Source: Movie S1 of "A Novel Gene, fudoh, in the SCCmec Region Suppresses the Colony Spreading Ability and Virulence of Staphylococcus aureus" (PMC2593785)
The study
The authors compare how colonies of clinical methicillin-sensitive and methicillin-resistant S. aureus behave on soft agar. They test whether genes in SCCmec, the chromosomal region carrying methicillin resistance, affect this behaviour and virulence. S. aureus has no flagella.

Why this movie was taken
It is a time-lapse comparison of two derivatives of Newman, a laboratory methicillin-sensitive strain. Left plate: Newman with the empty integration vector (pInt), the control. Right plate: Newman with the same vector carrying intact fudoh, a small open reading frame from SCCmec (pInt-fudoh), integrated in the chromosome. In the standard assay, 2 µl of overnight culture is spotted at the centre of a 150 mm plate of tryptic soy broth with 0.24% agar and incubated at 37°C. Whole plates are seen from above, with no fluorescent marker; pale material on the dark background is bacterial growth. Ten hours are shortened to 20 s according to the caption; the frame interval is not stated. No clock or scale bar is visible in the frames supplied.

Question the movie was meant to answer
How does each colony change in extent and shape over ten hours, and do the two strains differ?

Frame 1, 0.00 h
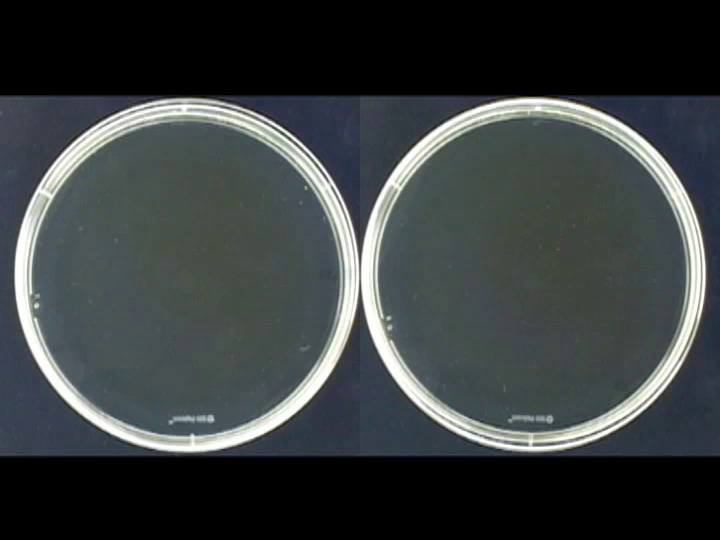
Each plate holds a population of *S. aureus*, non-flagellated cocci that divide into clusters and cannot swim. On wet 0.24% agar such a population can still enlarge its territory: division supplies cells and pushes them outward, while a liquid film lets cell groups slide over the surface. In other work on this species, this colony spreading needs wall teichoic acids (PMC3033363) and is driven by surfactant peptides, the phenol-soluble modulins, which quorum sensing switches on as cells become dense (PMC4850448); the PSMα peptides promote it, whereas δ-toxin opposes it (PMC5056675). Stiffness and wetness of the agar also matter, so the two plates must be matched.

The experiment asks whether fudoh, a small open reading frame from SCCmec, changes this behaviour in Newman, which is methicillin-sensitive. The empty-vector strain controls for integration itself. Extent should be read separately from density, because a strain that merely grows slowly would also cover less ground.

Neither population has yet built a colony that the eye can pick out, because a 2 µl drop of overnight culture, probably millions of cells, scatters little light. Still, a barely detectable disc lies at each plate centre in the opening minutes, and the control's appears wider and fainter than the fudoh strain's. The drops therefore probably wetted unequal areas, so the two plates do not start perfectly matched.

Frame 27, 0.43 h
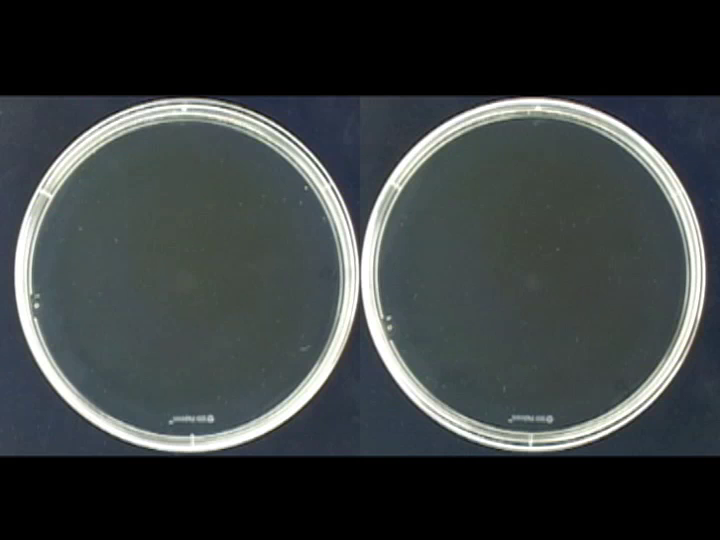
Both populations are now probably leaving lag phase where they were spotted. A very faint pale patch becomes visible at the centre of each plate, around 0.22–0.28 h and more easily by 0.43 h, as packed cocci begin to scatter enough light to show.

In rich medium at 37°C, *S. aureus* doubles in roughly 25–30 minutes, so cells from an overnight culture could have divided about once at most. The patches strengthen only slowly, which fits cells that are still adjusting. The drop soaking into the agar and concentrating its cells could also contribute, and filming may have begun some time after spotting.

The two patches are not the same size: the control's is about 9 mm wide and pale, the fudoh strain's about 5–6 mm wide and brighter at its centre. Their total signals are similar, so a comparable number of cells is probably laid out over a wider area in the control. Neither has pushed outward, so this gap reflects how the drops settled; spreading has not begun in either strain, perhaps because cell numbers and secreted surfactant are still too low.

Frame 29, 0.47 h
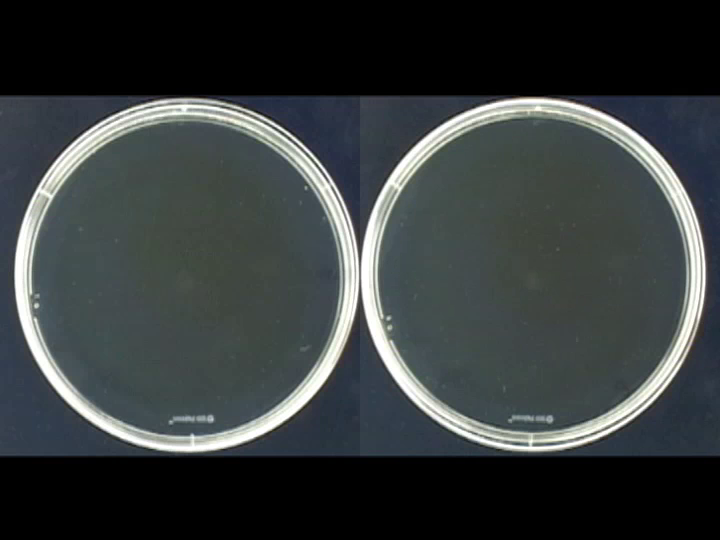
Neither population visibly changed, as expected: the interval is only about two and a half minutes, perhaps a tenth of a division time for *S. aureus* in rich medium at 37°C. The cocci probably continued leaving lag phase and enlarging, but that would add too little biomass to register from above. Both strains remain faint patches where they were spotted, the control's wider and paler than the fudoh strain's as before, with no outward movement in either.

The control patch looks slightly weaker than a moment ago. Cells would not be lost this quickly, so this is flicker from video compression at the limit of detection. Steady brightening over later frames is needed to show growth.

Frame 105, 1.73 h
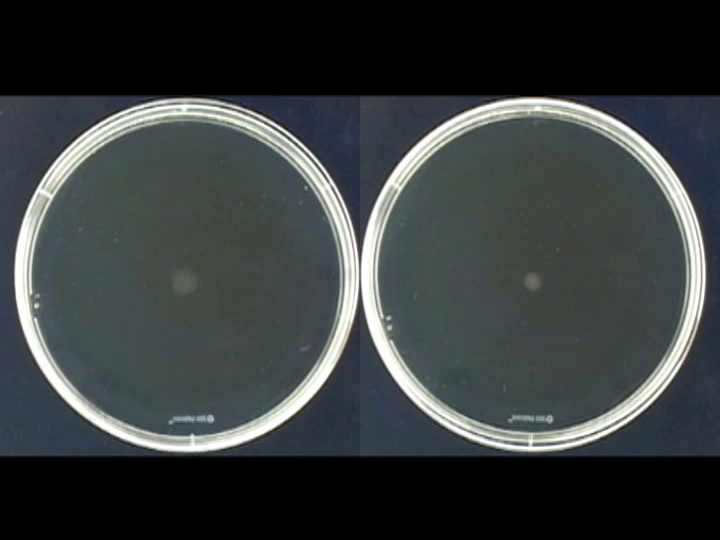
Both populations are now clearly growing, and at the same pace: each patch brightens steadily rather than flickering, as dividing cocci pile up and scatter more light. From about 0.7 h the signal of either patch doubles roughly every 33–35 minutes, close to the division time expected in rich medium. Scattered light is only a proxy for cell number, but this argues that fudoh does not slow growth.

The control colony is about 10 mm wide and the fudoh colony about 6 mm at half brightness, a gap present since the opening minutes. The control's cells simply occupy a wider original footprint, so its disc is paler; the fudoh patch packs its cells into a smaller, brighter spot.

The control may be just starting to slide outward on the surface film: a faint, ragged skirt is appearing outside its disc, while the fudoh edge stays smooth. Thin margins becoming visible would look similar, so continued divergence is the real test.

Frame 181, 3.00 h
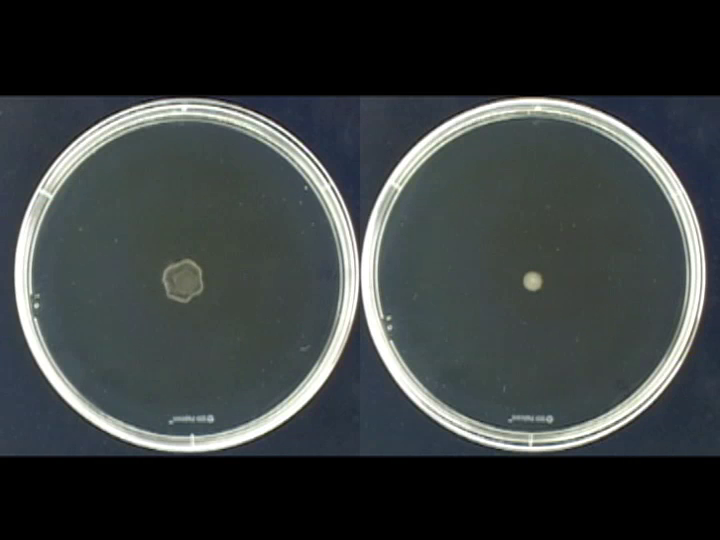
The control population has begun true colony spreading, while the fudoh population grows in place. An irregular fringe develops around the control spot near 2 h, thickens into a rim by 2.6 h and advances as a scalloped front. The colony widens from roughly 11 to 18 mm, taking the plate as 150 mm. Late on, the front moves at several millimetres per hour, around a cell diameter per second, too fast for division pushing alone; cell groups are probably sliding on a liquid film, perhaps helped by surfactant. In another *S. aureus* strain, cells in the colony float and drift on extracted water by about 2.5 h (PMC4850448).

The control's original disc stops brightening between about 2.0 and 2.6 h, although the colony's total signal goes on doubling at its earlier pace. New cells are therefore probably carried outward instead of piling up where they were born. The bright rim suggests cells gathering at the film's edge, with a thinner layer behind.

The fudoh colony stays about 8 mm wide, and its centre gains about three-quarters in brightness over that same half hour, then more. Its cells divide without spreading, and slow growth is not the explanation. How fudoh restrains them is not visible here.

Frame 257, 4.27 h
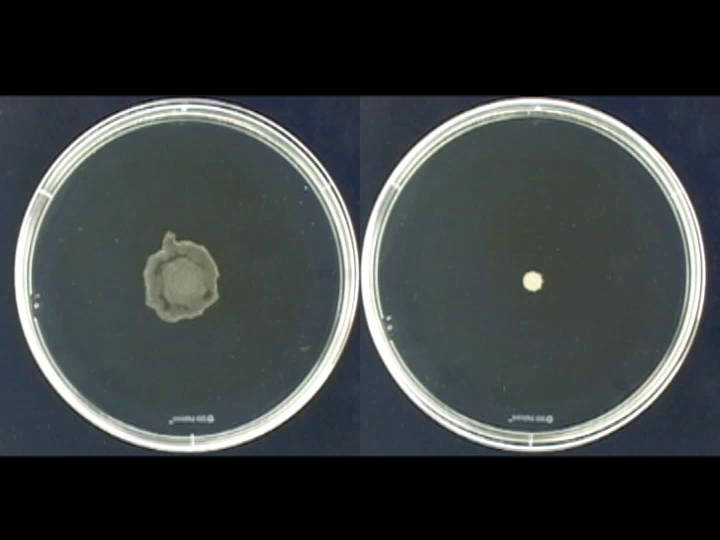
The control population keeps spreading, and cell division is filling in the ground behind its front. The colony widens from about 18 to 35 mm, so each edge advances 6–7 mm per hour on average, slower at first and faster later; the supply of liquid and new cells probably keeps pace. Area rises about three and a half times, which about two doublings could populate, though sliding must still carry cells outward.

Inside, the original spot has thickened into a broader, angular plateau roughly matching the 3.00 h outline, while the rim has widened into a dense band. A thin, patchy moat remains between them, perhaps where the film moved on before cells multiplied. From about 3.85 h, one point on the front outruns its neighbours and becomes a finger advancing at roughly twice their speed, possibly over wetter agar or a locally surfactant-rich group.

The fudoh colony stays about 8–9 mm wide yet becomes dense and bright, so its cells are accumulating without spreading, further weakening any growth-defect explanation.

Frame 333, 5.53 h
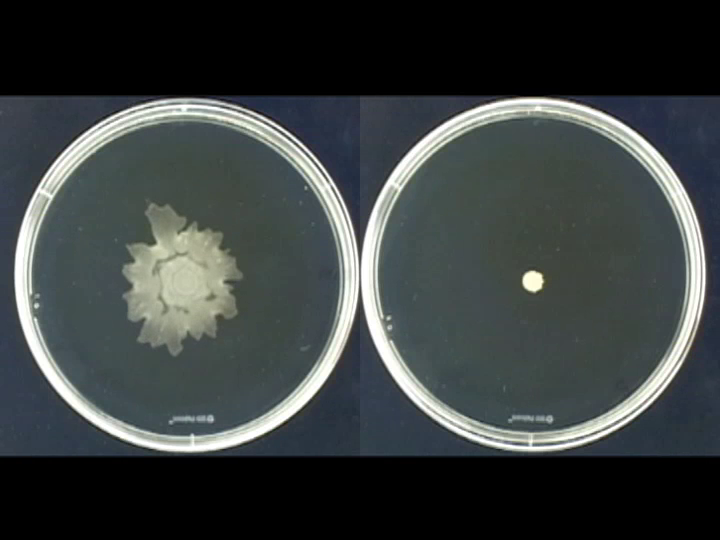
The control population has switched from spreading as a nearly even front to spreading as separate lobes. Small points appear along the margin by about 4.5–4.7 h, then lengthen into roughly a dozen or more lobes. The colony widens from about 35 to 54 mm; lobe tips gain about 8–10 mm per hour and the first finger about 12. The margin between them still moves 3–8 mm at first, but slows sharply after about 5 h, and these lagging stretches become the clefts.

This looks like a fingering instability: any group slightly ahead reaches fresh, wet agar and keeps moving, while lagging groups may be starved of liquid. Surfactant gradients could amplify this. In other assays *S. aureus* dendrites form behind slime-bound 'comets' with traits of active motility, but those move only about 0.2–1.2 mm per hour (PMC4683532), so sliding on fluid fits these lobes better. The first finger has broadened into a fan with a splitting tip. Because lobes now form all around, a single wetter patch is a less sufficient explanation than my last note suggested.

Cells thicken behind the tips, brightening the lobe bases and narrowing the moat, while the tips remain thin.

The fudoh colony gains at most about a millimetre, remaining dense and compact with a slightly uneven edge, and sends out no lobes.

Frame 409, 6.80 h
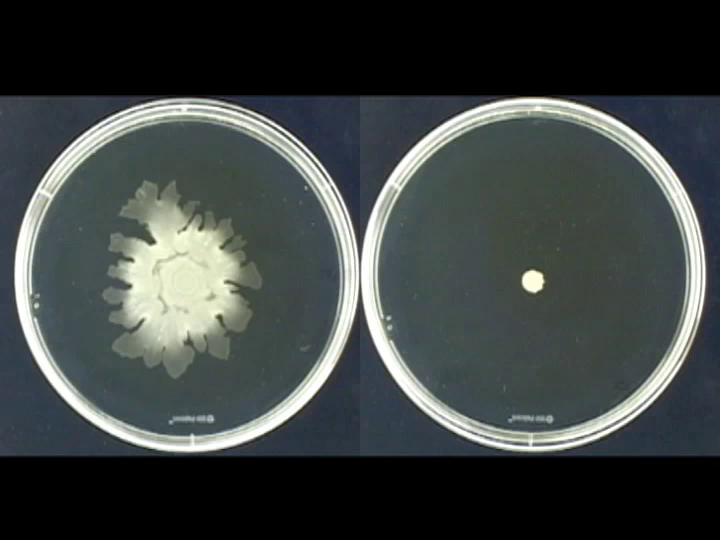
The control population is now spreading almost entirely through its lobes, while the cells behind them multiply into a dense mat. The colony widens from about 54 to 71 mm. Most tips advance 5–9 mm per hour, a little slower than before, yet the colony gains area faster than at any earlier time, about 1,200 mm² per hour, because so many lobes share a longer margin. The total supply of cells and liquid has therefore not clearly begun to fail. The large fan keeps splitting into branches, which supports a fingering instability.

The deepest cleft floors stay almost fixed, and cells there thicken against a sharp edge, so they are probably stalled but still dividing. The lobes broaden, yet many clefts stay open; perhaps liquid is depleted between neighbouring lobes, or their surfactants push the fronts apart.

The interior brightens strongly, fading toward the tips. This gradient probably reflects age, with newly occupied ground holding few cell layers. Thin remnants of the moat persist.

The fudoh colony remains dense and about 10 mm wide, with no lobes: its cells show no sign of delayed spreading.

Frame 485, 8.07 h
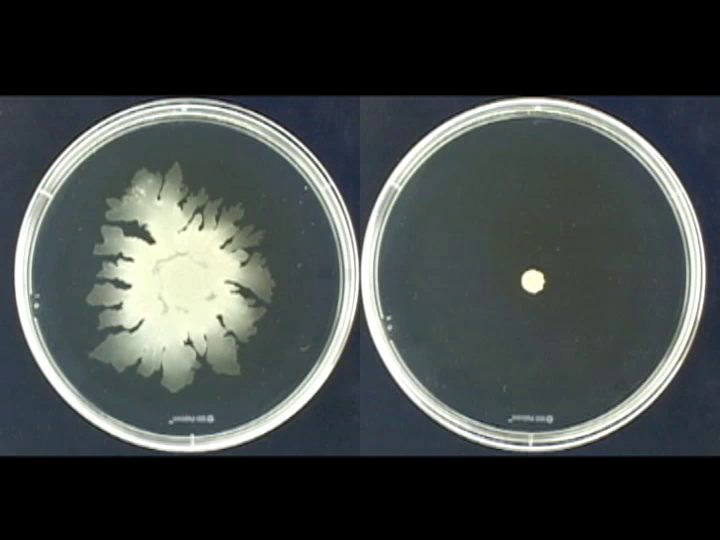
The control population is still spreading, but its advance has begun to slow. The colony widens from about 71 to 84 mm and most tips gain about 5 mm per hour, down from roughly 7, and the gain in area now also falls slightly, to about 1,000–1,100 mm² per hour. The longer margin probably needs more liquid and cells than the colony delivers, while drying agar or cells nearing stationary phase could also contribute.

Tips become notched and jagged as they keep splitting. Lobes also broaden sideways, narrowing several clefts to slits and nearly enclosing some pockets of bare agar. Neighbouring fronts can therefore come very close, which weakens mutual repulsion by surfactant as a general explanation for open clefts; local loss of liquid remains possible.

Behind the tips, cells keep thickening, and the moat and original spot's outline fade into one mat. Brightness there is near saturation, so further growth would be hard to see.

The fudoh population remains a dense colony about 10 mm wide, still without lobes.

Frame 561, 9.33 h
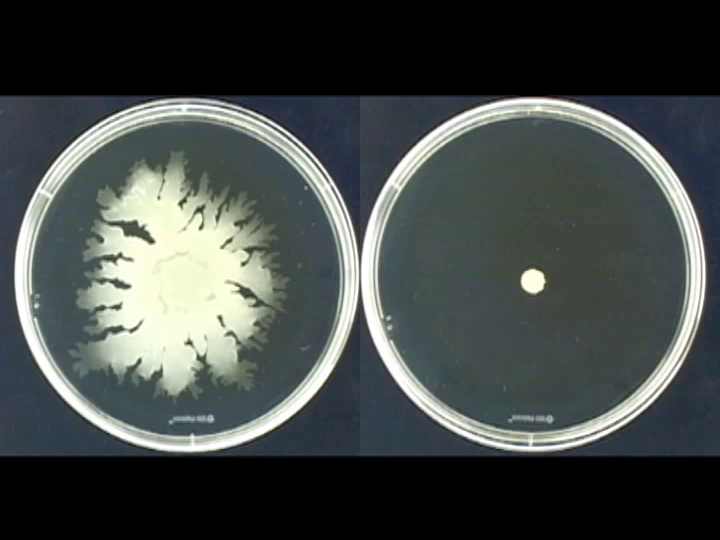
The control population keeps spreading, but its leading lobes are breaking into many finer fingers. The broad, nearly smooth fronts of the lower lobes become deeply notched, first as shallow teeth by about 8.5–8.7 h, then as short branches a few millimetres wide. Side tips still gain roughly 4–6 mm per hour and the upper tips about 3. The bottom lobe creeps at only about 2 mm per hour until about 9 h, then sends out thin fingers that advance several millimetres per hour. That unevenness and local restart favour local limits, such as a thinning liquid film that feeds only some points, over the whole colony entering stationary phase. The colony's gain in area, about 1,100 mm² per hour, has not fallen further.

Cells behind the tips keep multiplying, so dense growth extends farther into the lobes, yet most cleft floors stay put.

The colony has grown to about 98 mm across its shorter axis and 108 mm along the longer one, up from about 84 and 98 mm.

The fudoh colony remains dense, about 10 mm wide and lobeless. The control covers well over fifty times its area, consistent with the insert suppressing spreading rather than growth, though the mechanism remains unseen.

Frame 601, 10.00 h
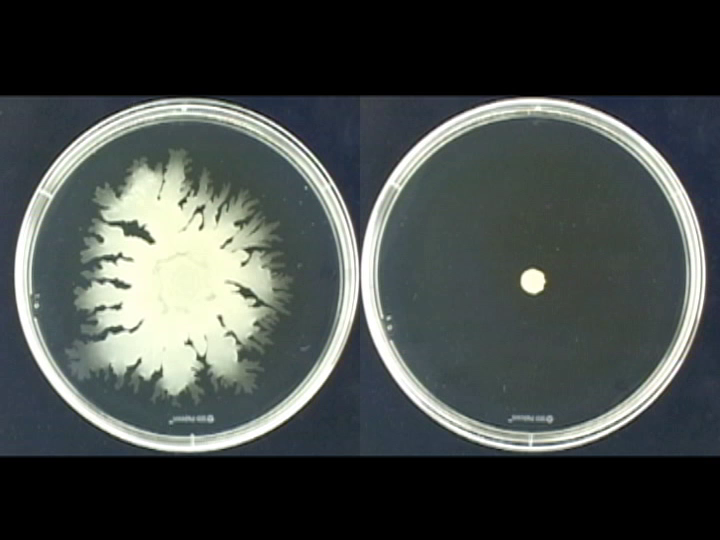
The control population is still spreading through fine fingers for as long as the movie shows it, with no terminal slowdown. Until about 9.7 h outer tips gain roughly 3–6 mm per hour and the colony adds area at the same pace as before, about 1,100–1,200 mm² per hour, reaching about 101 by 109 mm. After that the picture is held still, so the apparent stop is not a biological one. Thin fingers on the bottom lobe keep lengthening, continuing the advance that resumed near 9 h, as when a thinning film feeds only some branches. Cells behind the tips thicken slightly and cleft floors stay fixed, so old margins seem stalled rather than merely delayed.

The fudoh population ends as a dense, lobeless colony about 11 mm wide, with no late escape. It grew well but did not colonise new ground, so the inserted fragment is associated with suppressed spreading in Newman, at least on this pair of plates. Which part of the insert acts cannot be seen. Later work found that stop codons in the fudoh frame leave suppression intact, whereas the overlapping psm-mec gene on the opposite strand acts through both its RNA and its peptide (PMC3033363); the RNA blocks translation of AgrA, lowering PSMα (PMC3617227). Less surfactant would fit this outcome, but the movie cannot test it.

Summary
*S. aureus* cannot swim, but on wet soft agar a dense population can spread, probably as cell groups slide on a liquid film aided by secreted surfactant, while division supplies cells. Both populations were faint patches by 0.43 h, the control's wider from the start, and both then brightened at the same pace, doubling about every 33–35 minutes until spreading began. The control began spreading near 2 h, when its original disc stopped brightening as cells were probably carried outward, and it was about 18 mm wide by 3.00 h, its front advancing too fast for division pushing alone. It spread fairly evenly to about 35 mm at 4.27 h, then broke into lobes from about 4.5 h, with tips advancing about 7–10 mm per hour. Cells behind the tips multiplied into a dense mat, while many cleft margins stalled. After 7 h most tips slowed, and from about 8.5 h they split into finer fingers, yet area kept rising by about 1,000–1,200 mm² per hour to about 101 by 109 mm at 9.7 h, after which the picture is held still. The fudoh population thickened strongly in place, was dense by 4.27 h, and widened only from about 6 to 11 mm.

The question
The movie clearly shows that these two colonies differ. The control changed from a disc to a scalloped colony and then a branched one, covering well over fifty times the area of the fudoh colony, which stayed compact and lobeless. The 4.27, 8.07 and 9.33 h frames show this best; 1.73 h shows both growing beforehand. Because both patches brightened equally fast at first and the fudoh colony became dense early, simple growth failure is unlikely, although cell number was not measured. That the insert causes the difference is supported only partly: there is one plate per strain, and the starting spots differed in size, so replicates with matched agar are needed. The movie cannot say which part of the insert acts; later work attributes the suppression to the overlapping psm-mec gene, not the fudoh frame (PMC3033363). The mechanism and any effect on virulence are not shown.

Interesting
1. From the opening minutes the control patch was about 1.6 times wider than the fudoh patch, before any spreading. Surfactant carried over in the overnight culture may have wetted the agar better. Confidence is low, since spotting varies. Test: spot replicate drops of washed cells with swapped supernatants and measure contact angles and phenol-soluble modulins.

2. Control cleft floors advanced with the front until about 5 h, then many stayed put for hours while nearby tips advanced. Cells there may lose liquid rather than viability. I am confident of the stalling, but only moderately of its cause. Test: image the film, stain for viability, and add water or surfactant to clefts.

3. Branches became finer as most tips slowed, though the bottom lobe restarted as thin fingers near 9 h. Local film thinning or nutrient depletion could explain this better than colony-wide stationary phase. I am confident of the pattern, with low to moderate confidence in its cause. Test: vary humidity, agar concentration and nutrients, and map growth and agr reporters at the tips.

